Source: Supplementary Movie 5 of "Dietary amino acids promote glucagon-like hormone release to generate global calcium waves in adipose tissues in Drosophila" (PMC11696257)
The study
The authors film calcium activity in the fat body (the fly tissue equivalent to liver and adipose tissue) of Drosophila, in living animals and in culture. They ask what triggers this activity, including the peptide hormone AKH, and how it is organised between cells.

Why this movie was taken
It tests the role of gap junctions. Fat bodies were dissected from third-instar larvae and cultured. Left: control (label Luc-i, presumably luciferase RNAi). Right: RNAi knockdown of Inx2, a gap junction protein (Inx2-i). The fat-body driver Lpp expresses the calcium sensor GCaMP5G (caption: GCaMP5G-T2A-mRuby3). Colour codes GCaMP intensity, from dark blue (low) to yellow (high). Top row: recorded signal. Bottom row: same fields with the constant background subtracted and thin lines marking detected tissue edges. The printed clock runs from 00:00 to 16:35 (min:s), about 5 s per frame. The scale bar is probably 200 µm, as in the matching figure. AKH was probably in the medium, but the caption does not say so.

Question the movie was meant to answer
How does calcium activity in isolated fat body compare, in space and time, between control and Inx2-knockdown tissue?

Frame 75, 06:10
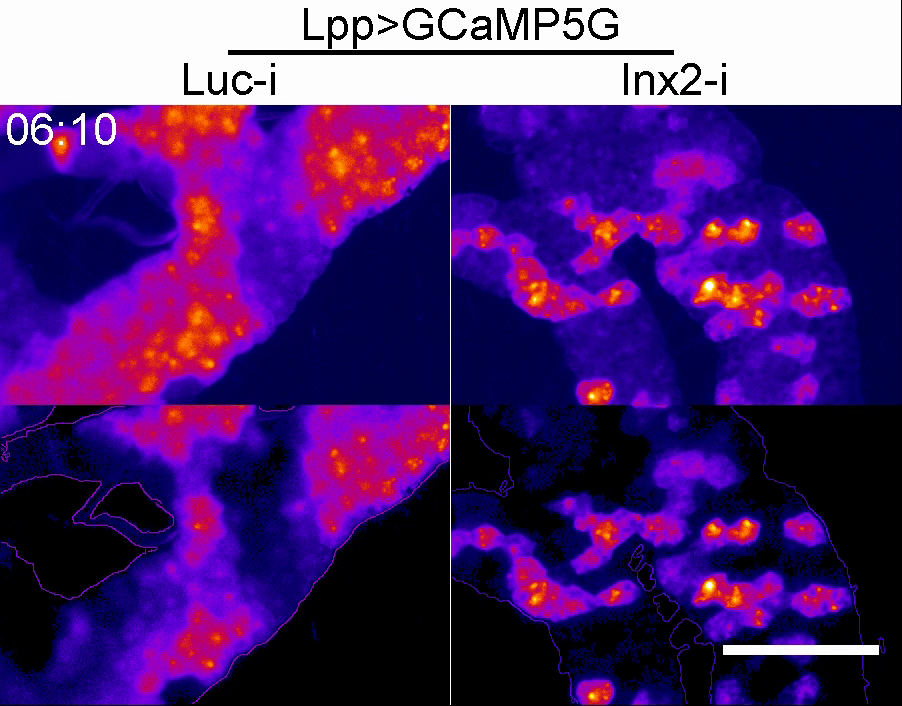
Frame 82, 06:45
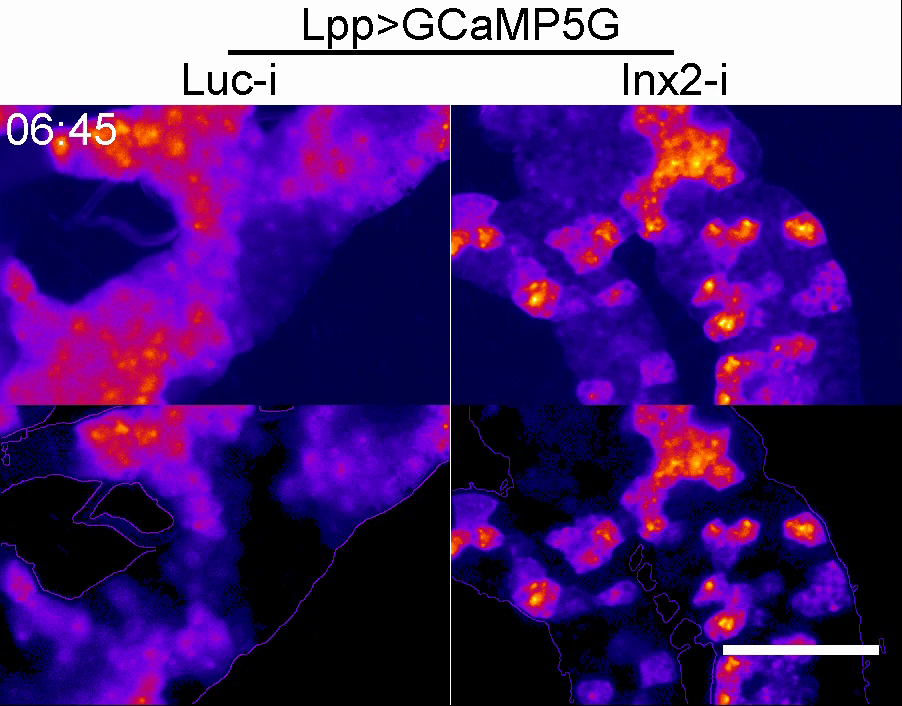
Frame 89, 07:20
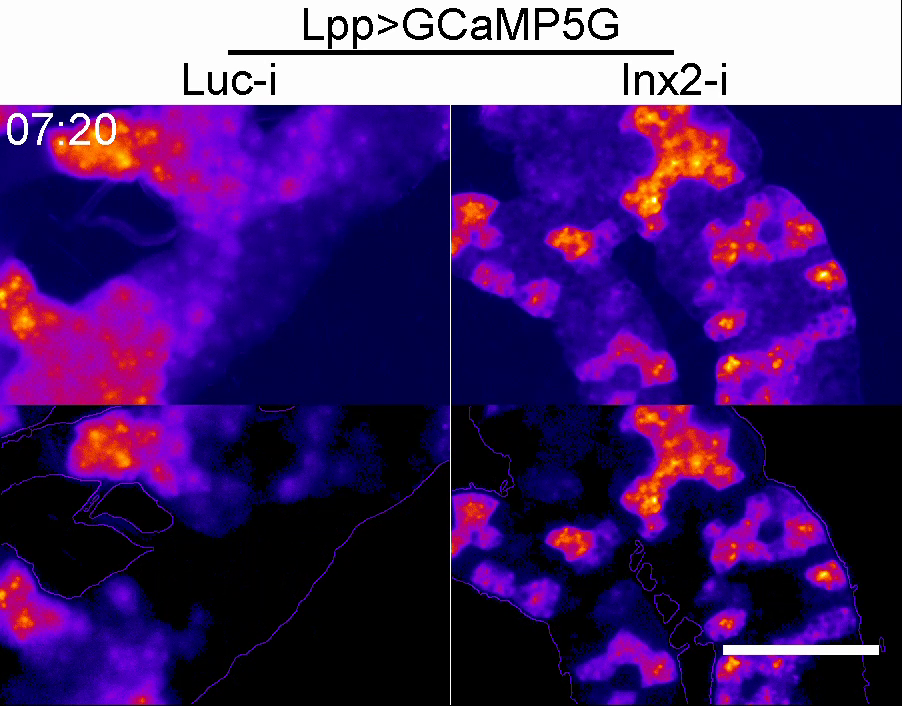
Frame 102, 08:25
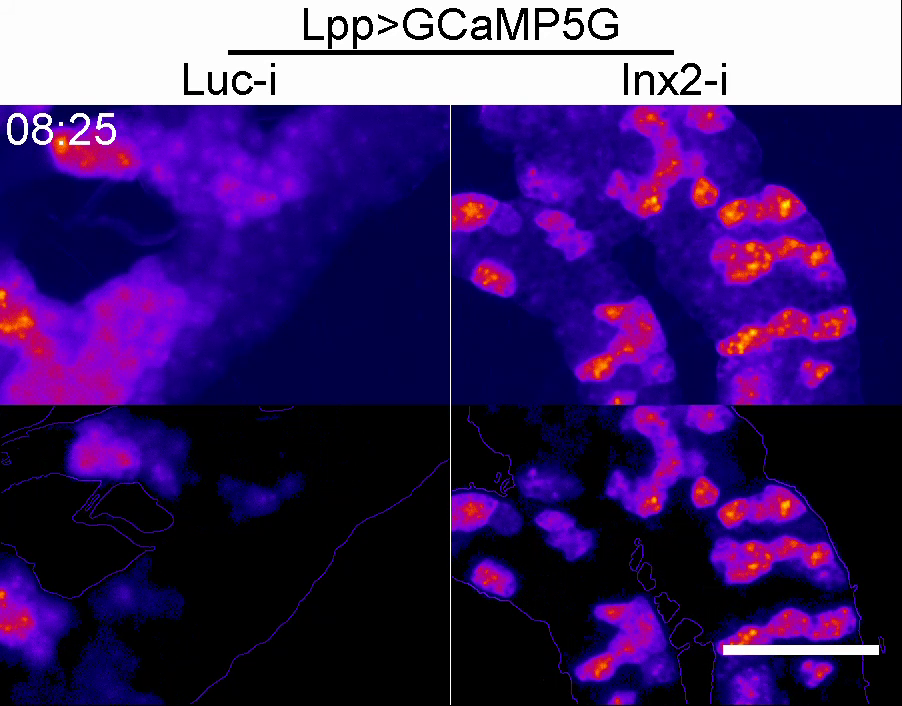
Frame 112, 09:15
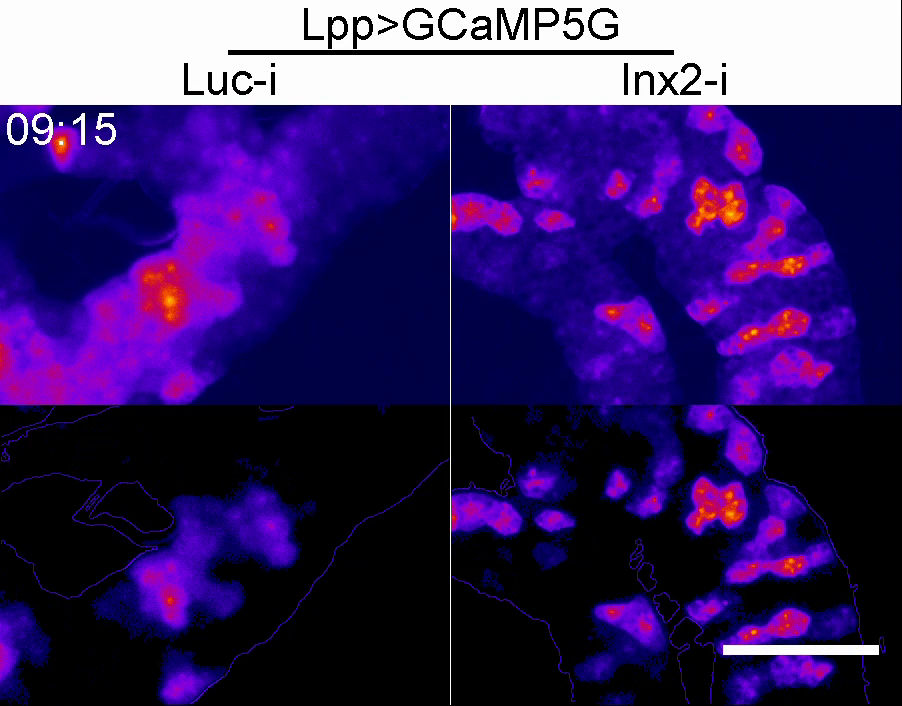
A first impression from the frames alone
Active knockdown cells form several parallel rows across the lobe, with quieter rows between them. Seen: around 08:00 to 09:15 the right lobe carries about four bands, each one or two cells wide. They run from the cleft toward the outer edge, at fairly even spacing, with dim tissue between. The notes treat these as separate chains; the shared orientation and spacing are unexplained. Inference: cells may lie in anatomical files that share residual junctions or firing history. Alternatively, neighbouring rows may tend to alternate, as when a firing cell delays the next by draining a shared messenger or local ligand.

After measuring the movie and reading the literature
Brief stripes of active cells, not special rows
In one piece of fly fat tissue with reduced gap junctions, active cells briefly line up as about four stripes across a lobe, but over the whole movie the cells show no more row order than their crosswise shape and weak leftover coupling between neighbours would give.

Two things the claim needs cannot be tested here: a second dissected larval knockdown lobe, and cell outlines independent of calcium. What follows concerns one piece of tissue.

The stripes are there, briefly. Between roughly frames 98 and 110 the right lobe carries about four bands of active cells from the cleft to the outer edge, with 11-13 of 37 outlined cells active. Drift, saturation and repeated frames do not explain them. The bands shift, fuse and dissolve, and in the cell-averaged profile their spacing is no more even than with shuffled cells.

Cells lie crosswise: 25 of 37 in the right lobe and 13 of 18 in the left. One or two adjacent active cells therefore already make a bar. The outlines come from the calcium signal, so merging of co-active neighbours may inflate this; a finer outline lowered the crosswise share from 85% of 41 to 63% of 51. Neighbours are weakly correlated, 0.22 against 0.06 for scrambled positions, matching the paper's own value near 0.2 (Supplementary Fig. 6D). Residual junctions are a plausible cause, not a tested one.

The first reader's proposed test compares coupling along and across rows. In-row neighbours correlate at 0.286 (39 pairs), between-row neighbours at 0.208 (26 pairs), p=0.21. Against a null matched for shape and clumping, the whole movie gives p=0.52. The same test detected planted row coupling in 25 of 25 simulations at contrast 0.30; the observed contrast is 0.09. Strong row coupling is therefore unlikely in the right lobe; a mild preference is not excluded.

Several results go the other way. In frames 97-112 the stripes exceed cell shape alone (p=0.027; 0.083 with clumping), with some periodicity at 55 px (p=0.030). In-row onsets follow each other more than chance in 2 of 12 tests. The left lobe leans the same way, p=0.13. The window was chosen for its stripes, about one window in ten matches it, and the opening frames are as striped.

Alternation is not supported: cells in adjacent rows correlate positively. Slow relay is suggested by sloping traces, but onset timing differs between regions.

The in vivo and adult knockdown movies show no set of rows by eye. The nearest known result is the source paper itself; a ring canal preprint offers a route for pairs, not rows. The finding is best treated as ordinary.

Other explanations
(1) Cell files with stronger coupling along the row (about 15%). For: neighbour correlation 0.286 in rows (39 pairs) vs 0.208 between rows (26 pairs); onsets of an in-row neighbour 1-4 and 1-10 frames earlier exceed position-scrambled chance (0.16 vs 0.08, p=0.025; 0.30 vs 0.20, p=0.040; 2 of 12 uncorrected tests); left lobe contrast 0.24, p=0.063 shuffled, 0.13 matched, positive in 19 of 20 ten-frame blocks. Against: pair difference p=0.21 whole movie, 0.18 in the window, in a test with 80% power at a difference of 0.21; matched p=0.52 where strong planted coupling is always found. Weaker preferences remain possible. Pair similarity between movie halves is no greater for neighbours (0.35) than non-neighbours (0.43), so fixed links are not shown.
(2) Rows alternate through inhibition or depletion (about 3%). Against: neighbours in adjacent rows correlate positively (0.208). For: an excess of any-neighbour onsets 13-20 frames earlier (0.47 vs 0.33, p=0.007) could be delay, but is absent for the along-lobe pairs (p=0.45).
(3) Slow relay fronts whose crests look like rows (about 10%). For: sloping kymograph traces, ~0.2 um/s by eye. Against: 65 events only; later-lag excess differs between regions.
(4) Display or imaging artefact (<1%); merging of outlines affects the shape claim only.

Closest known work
PMC11696257 (source, opened) is nearest: same tissue and movie, scattered activity, residual neighbour correlation near 0.2. Left as new: only that cells in this piece lie crosswise and that the stripes do not exceed the matched null over the movie. PMC12259129 (preprint, opened): larval adipocytes are each joined to exactly one neighbour by a ring canal passing cytoplasm; could link pairs after Inx2 loss, not rows of three or more; no calcium-wave data seen in the passages read. PMC8601605 (opened): wing disc calcium modes depend on stimulation and gap junction communication; other tissue, no rows in the passages read. PMC4980486, PMC5317010, PMC4126407 (abstracts only): wing disc waves and astrocyte network topology.

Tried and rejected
Row-order statistic on thresholded cells: p 0.056-0.49 in eight of eight frames from 90 to 112, lowest at frame 106. Ideal alternating rows scored 0.39-0.57 with the first outlines, observed 0.18-0.31 with the second. The maximum-angle column of a check was invalid (empty bins) and redone in a check. First outlines merged cells (18, 30) and were redone. Mean lagged correlation has no delayed peak. Fixed pair links not separable from shared firing patterns. Control tissue was not used as a row control because its waves cover many cells at once.

